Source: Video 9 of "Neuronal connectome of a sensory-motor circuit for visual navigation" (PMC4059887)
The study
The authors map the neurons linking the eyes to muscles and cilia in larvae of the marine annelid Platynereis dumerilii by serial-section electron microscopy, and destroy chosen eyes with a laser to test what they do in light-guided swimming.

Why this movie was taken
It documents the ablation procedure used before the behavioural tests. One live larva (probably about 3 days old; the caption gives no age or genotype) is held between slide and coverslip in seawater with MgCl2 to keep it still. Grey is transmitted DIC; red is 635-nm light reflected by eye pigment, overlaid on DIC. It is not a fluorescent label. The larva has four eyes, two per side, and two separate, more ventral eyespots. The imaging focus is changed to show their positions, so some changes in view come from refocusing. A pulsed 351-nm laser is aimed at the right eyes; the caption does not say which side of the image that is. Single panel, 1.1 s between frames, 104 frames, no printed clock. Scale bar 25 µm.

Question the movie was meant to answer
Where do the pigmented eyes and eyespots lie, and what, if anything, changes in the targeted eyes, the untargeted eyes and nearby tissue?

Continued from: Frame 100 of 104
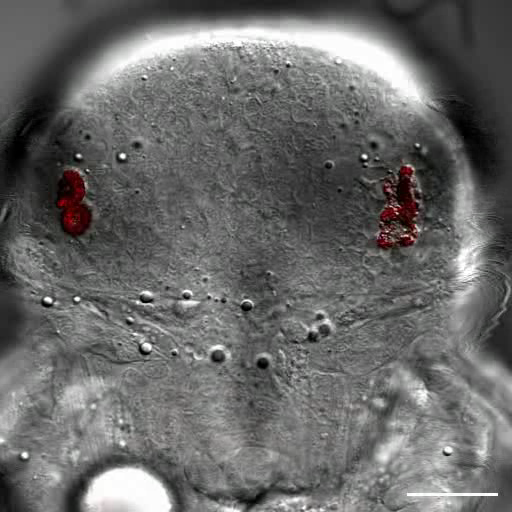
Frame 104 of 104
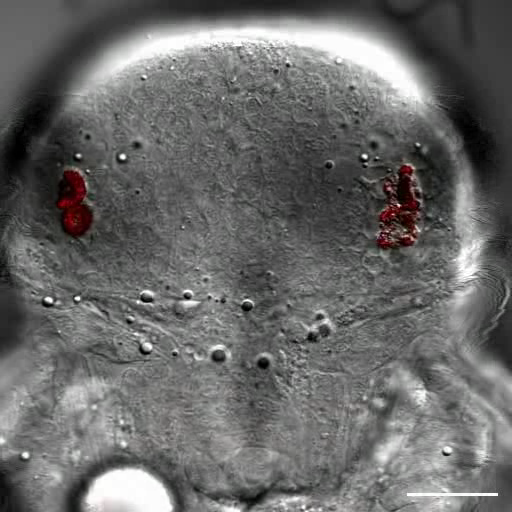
The damaged posterior eye probably takes one more laser hit as the movie ends. Its fragments hold nearly still for about 3 s, then within the last second the front clump, where it meets the anterior remnant, becomes more broken and granular, with bright specks at its medial edge. A sudden local step after a pause fits a pulse better than gradual collapse, though no later frame shows whether the change lasts.

The rounded outlines about 5 µm across just behind this eye persist with little further change. They are confined to the wounded side, so they are probably swollen cells or membrane blebs from injured cells rather than an effect of focus, but no membrane or death marker tests this.

Pigment remains clumped at the wound instead of spreading through the head. The opposite eyes keep a curved anterior cup and a round posterior one, and ciliary arcs still change. The larva therefore ends with intact directional shading on one side only; whether the targeted photoreceptors are dead, and how steering changes, needs the behavioural tests.

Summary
The larva steers by comparing light on its two sides. Pigment cups restrict each eye's view, and the mapped brain circuit links photoreceptors to trunk muscles while cilia propel the body. At the start all four main eyes are intact. As focus descends (about 10–30 s), their cups close into solid walls and darken, then two ventral eyespots appear, clearest at about 30–43 s. Focus turns back at about 36–37 s and reaches the main eyes again by about 57–66 s, restoring all four cups, so their earlier darkening was optical.

Ablation then proceeds in abrupt steps. The anterior eye of the targeted pair breaks at about 70–80 s and the posterior eye at about 88–90 s, with bright specks lasting about 1 s that are probably brief bubbles. Surviving pieces break at about 97, 102, 108 and 113 s, which fits repeated pulses. Pigment stays in clumps, the opposite cups persist and cilia apparently keep beating. Directional shading should therefore survive on one side only. Photoreceptor death and altered steering are not shown.

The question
The movie answers this partly. It clearly locates the pigment: two adjoining eyes per side (frames 1 and 56), and one eyespot per side about 22 µm farther forward and slightly lateral, at a deeper level (frames 28–40). It also clearly shows local destruction of the targeted pigment cups, anterior (frames 65–74, last rear lobe at 89) then posterior (81–104), while the untargeted eyes keep their C-shaped and round cups in frame 104. Damage identifies the targeted side, and a dorsal view agrees with it being the right. Nearby tissue shows no large tear, but the first hits push the neighbouring eye and droplets by up to about 1 µm, and cell outlines sharpen around the wound only. Focus never returns to the eyespots after ablation, so their survival here is untested, as is photoreceptor death. In another larva of the study (Video 10), both eyespots remain as dark spots after both left eyes were ablated.

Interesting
1. Each eyespot's pigment separates into a compact lateral patch and a granular medial arm (frames 28–40). Serial EM at this age found one pigment cell with a cup-shaped hollow and two photoreceptors (PMC3687135), so one bent shield is likelier than two pigment cells. The two-part form is fairly certain; how it maps onto the two photoreceptors is not. Membrane labelling of a live larva with a fine z-stack would show whether each part shades a different photoreceptor.

2. The broken pigment stays clumped and spreads only about 1–2 µm, outward in several directions (frames 65–104). Neighbouring cells may contain it. Containment is clear over about 40 s, its cause is a guess. Rounded outlines behind the wound could be swollen cells: their contrast rises by roughly 80% between frames 61 and 104 while the matching tissue on the opposite side stays flat, which argues against refocusing alone. Membrane and cell-death dyes with z-stacks over hours would test both.

3. Probable prototroch cilia keep changing shape in MgCl2 and throughout ablation. Beating may persist without the synaptic drive muscles need. Motion is likely, since the ciliary region changes in every frame on both sides, before and after the hits. Normal beating is unknown at this frame rate, and the brief whole-body ciliary arrests that three-day larvae normally show (PMC5531833) could be missed. High-speed imaging with and without MgCl2, on both sides before and after ablation, would test this.

